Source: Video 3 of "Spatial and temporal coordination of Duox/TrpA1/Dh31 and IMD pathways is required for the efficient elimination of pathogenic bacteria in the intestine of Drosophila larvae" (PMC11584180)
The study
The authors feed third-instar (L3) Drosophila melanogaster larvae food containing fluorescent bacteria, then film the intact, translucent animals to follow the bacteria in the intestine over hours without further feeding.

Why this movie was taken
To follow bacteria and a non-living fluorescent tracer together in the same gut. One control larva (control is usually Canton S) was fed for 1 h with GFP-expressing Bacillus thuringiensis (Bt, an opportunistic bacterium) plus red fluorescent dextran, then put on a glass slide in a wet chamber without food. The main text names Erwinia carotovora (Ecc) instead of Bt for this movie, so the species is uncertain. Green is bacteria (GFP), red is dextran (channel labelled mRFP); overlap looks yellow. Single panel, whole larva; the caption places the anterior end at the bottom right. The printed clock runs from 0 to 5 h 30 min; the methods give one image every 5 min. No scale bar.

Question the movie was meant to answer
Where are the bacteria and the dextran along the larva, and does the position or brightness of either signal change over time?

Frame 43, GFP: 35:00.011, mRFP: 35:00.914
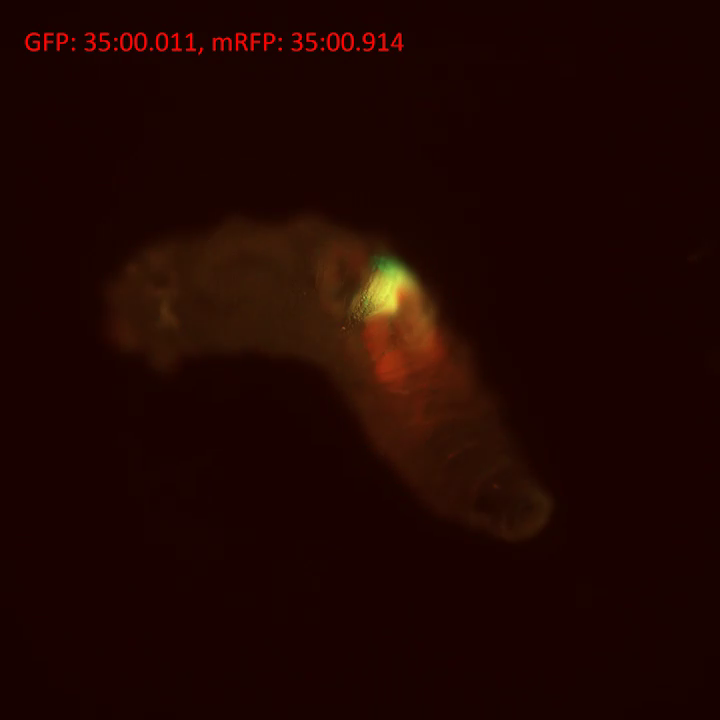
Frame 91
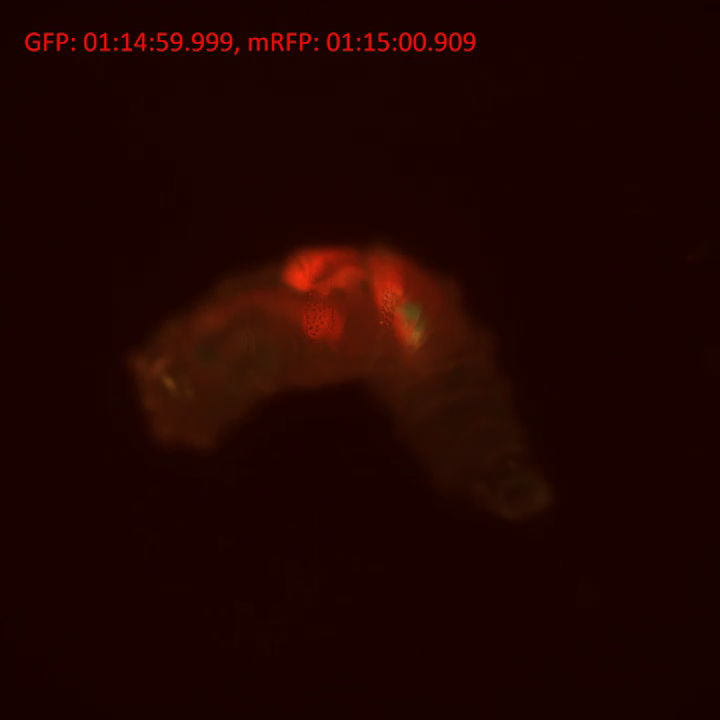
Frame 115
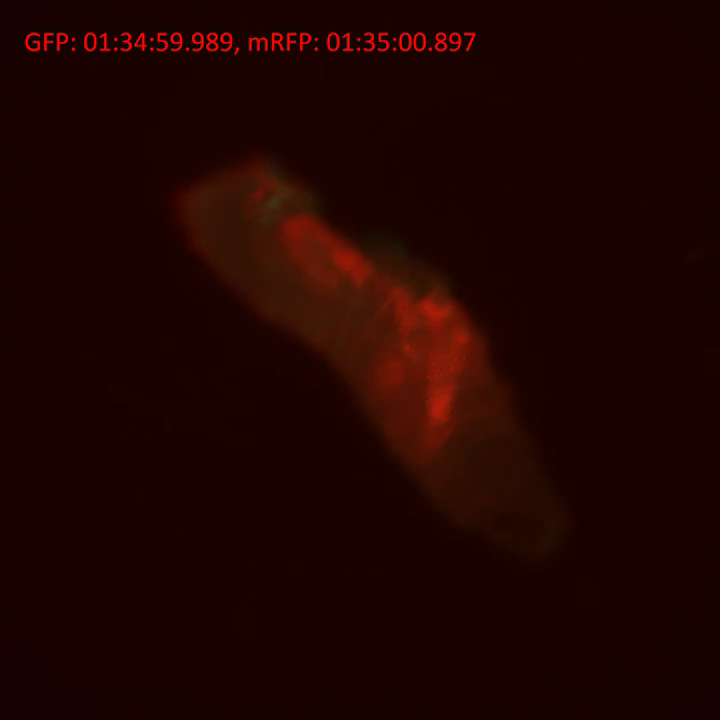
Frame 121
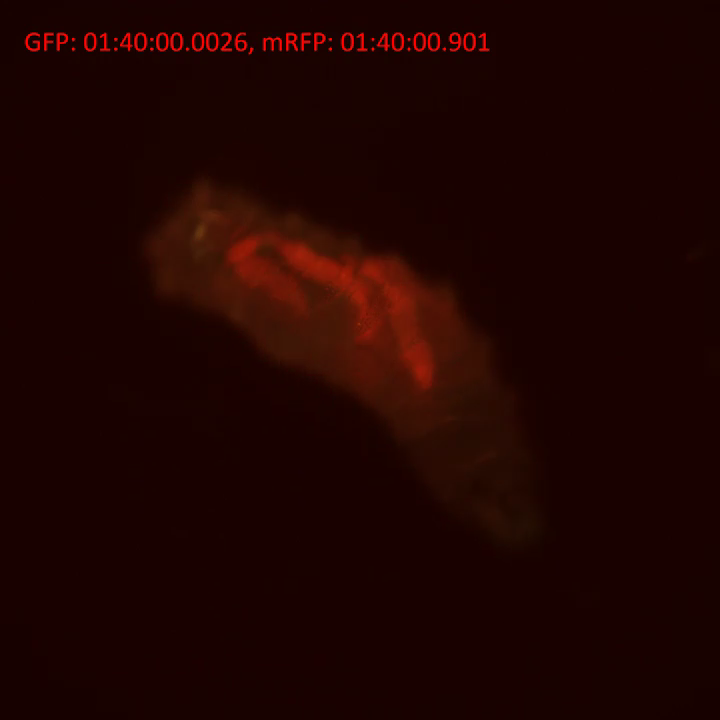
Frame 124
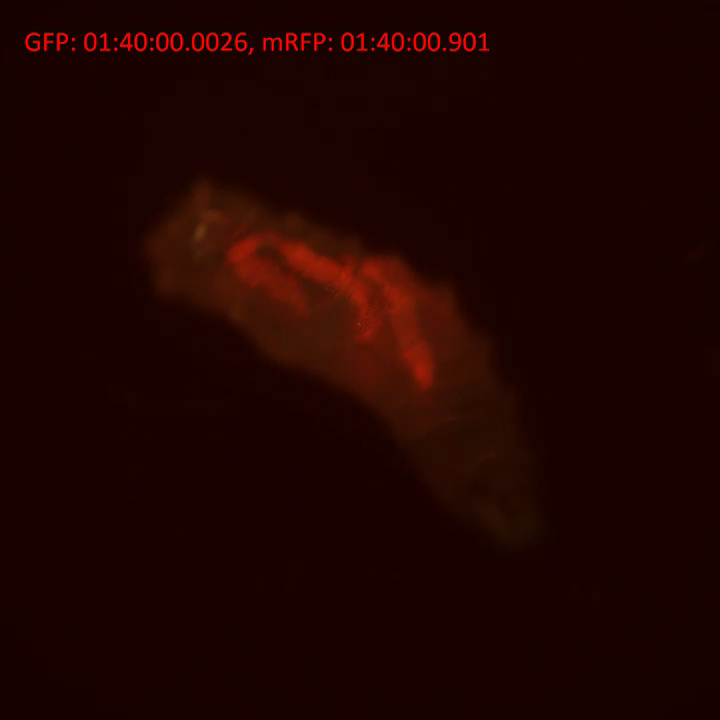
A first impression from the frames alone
Bacterial GFP stays near its starting level for about 45 min, then collapses in place. Seen: by the earlier notes, total GFP holds to 45 min, falls by about three quarters by 65 min and to under a tenth by 70-75 min, and is undetectable by 90 min, while the limb still contains dextran and no GFP appears downstream. The plateau then steep fall does not fit steady bleaching under evenly spaced exposures. Inference: a delayed antibacterial attack and lysis, or a sudden acid exposure that quenches GFP. The failure of GFP to recover argues only weakly against quenching, because bacteria that stayed upstream would not have reached alkaline gut.

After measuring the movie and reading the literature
Trapped gut bacteria stay bright, then fade fast
In one fly larva, bacteria trapped at the front of the gut glowed steadily for about 45 minutes and then lost nearly all their glow within about 35 minutes without visibly moving on, a vanishing the paper already reports and reads as killing, which this film alone cannot prove.

Killing was not tested in this film, and one control I relied on came out against a simple immune explanation. I state that first because the observation is sounder than its cause.

A larva that has just eaten GFP bacteria and red dextran holds both at the front of its midgut. The first reader said the green holds for about 45 minutes and then collapses in place. The pixels agree. After removing green that accompanies dextran, GFP is 0.85-1.20 of its early mean to 45 min, then 0.71, 0.55, 0.49, 0.29 and 0.08 at 50 to 70 min, and 0.02 at 80 min. A 47-min plateau then a 13-min decay beats steady decay. Some plateau images are near saturation. In the limb, GFP relative to dextran falls from 0.80 to 0.11 while red stays bright, and the limb dims evenly. A few percent of the green may have moved downstream.

The same shape occurs in both other control films opened, so in 3 of 3 control larvae, but with delays of about 47, 99 and 240 min. Of three comparison larvae, Rel with Ecc and blocked Lactiplantibacillus stay bright. Rel with Bt does not: its limb falls to 0.30 by 240 min while green spreads through the body. That may be bacteria leaving a failing gut, but it means limb dimming alone is not proof of IMD-dependent killing. I lower delayed attack to about 50%.

Two further facts count against it. The paper's colony counts barely fall this early: control Bt is flat from 1 to 2 h and about three-fold lower at 4 h, and Ecc is undiminished at 4 h. This larva may be an early responder, or its bacteria may lose fluorescence before culturability. Second, dextran is already passing back at 40-45 min (5 to 13% of red beyond the limb) while GFP is near its start. The paper says release follows disappearance. In this one film the two overlap, which keeps alive the rival that some bacteria were swept into the acid zone (pH map in PMC4890030).

The disappearance, its place and the killing reading are in the source paper, and its montages show plateau then loss in sister films. None of the figures I viewed shows this film. What is left as new is a curve, an early onset, and overlap of release with loss in one animal. That is a small refinement, scored low. Plating single guts alongside their GFP, with a pH dye, would decide it.

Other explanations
(1) Fluorescence lost in place with bacteria still culturable (acid, oxidant or metabolic loss): ~25%. For: GFP loss precedes the mean CFU fall; the Rel+Bt limb also dims. Against: blocked Lp and Rel+Ecc stay bright; larval anterior midgut is about pH 7, with the pH 2 zone behind it (PMC4890030). Luminal pH was not measured. (2) Passage with dextran into the acid zone and loss there: ~15%. For: dextran starts passing at 35-45 min, just before GFP falls; a few percent of green excess downstream at 75-85 min. Against: limb GFP/red falls seven-fold while red stays, so bulk flow alone is not enough; no GFP returns later, though bacteria killed in transit would not return. (3) Bleaching, focus or gain: ~5%. Against: one exponential fits worse in 3 of 3 control films; Video 16 retains signal. Exposure and light dose are not stated, and this film has a second channel. (4) Plasmid loss or turnover without attack: ~5%, inference only; the paper argues against it.

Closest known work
PMC11584180 (source, opened): same phenomenon and films. Left as new: an intensity curve for three control larvae, the early onset in this film, and overlap of dextran passage with GFP loss in one larva. Nearest other papers opened (passages only): PMC4890030, larval gut pH map and acid-limited bacterial load, no GFP kinetics in the passages read; PMC8880245, delayed abrupt but partial (10-20%) loss of periplasmic GFP from E. coli under a defensin, in vitro single cells. Search results only, not opened: PMC6138423 and PMC4699737 (ROS/TrpA1/Dh31 expulsion), PMC5509375 (LL-37 on E. coli).

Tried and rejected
My first reading that Rel larvae show no comparable loss used whole-body sums; a limb-only box reversed it for Rel+Bt. 'Residual' GFP in Video 2 was rear-end glow: a gut box gives zero by 420 min. Escaped bacteria as the source of faint downstream green: mostly bleed-through and glare, but a few percent cannot be excluded. Frame duplication: no effect at 5 min sampling. Limb values at 90 min in a check are rear spiracles, discarded. Red fraction after 65 min in a check discarded.

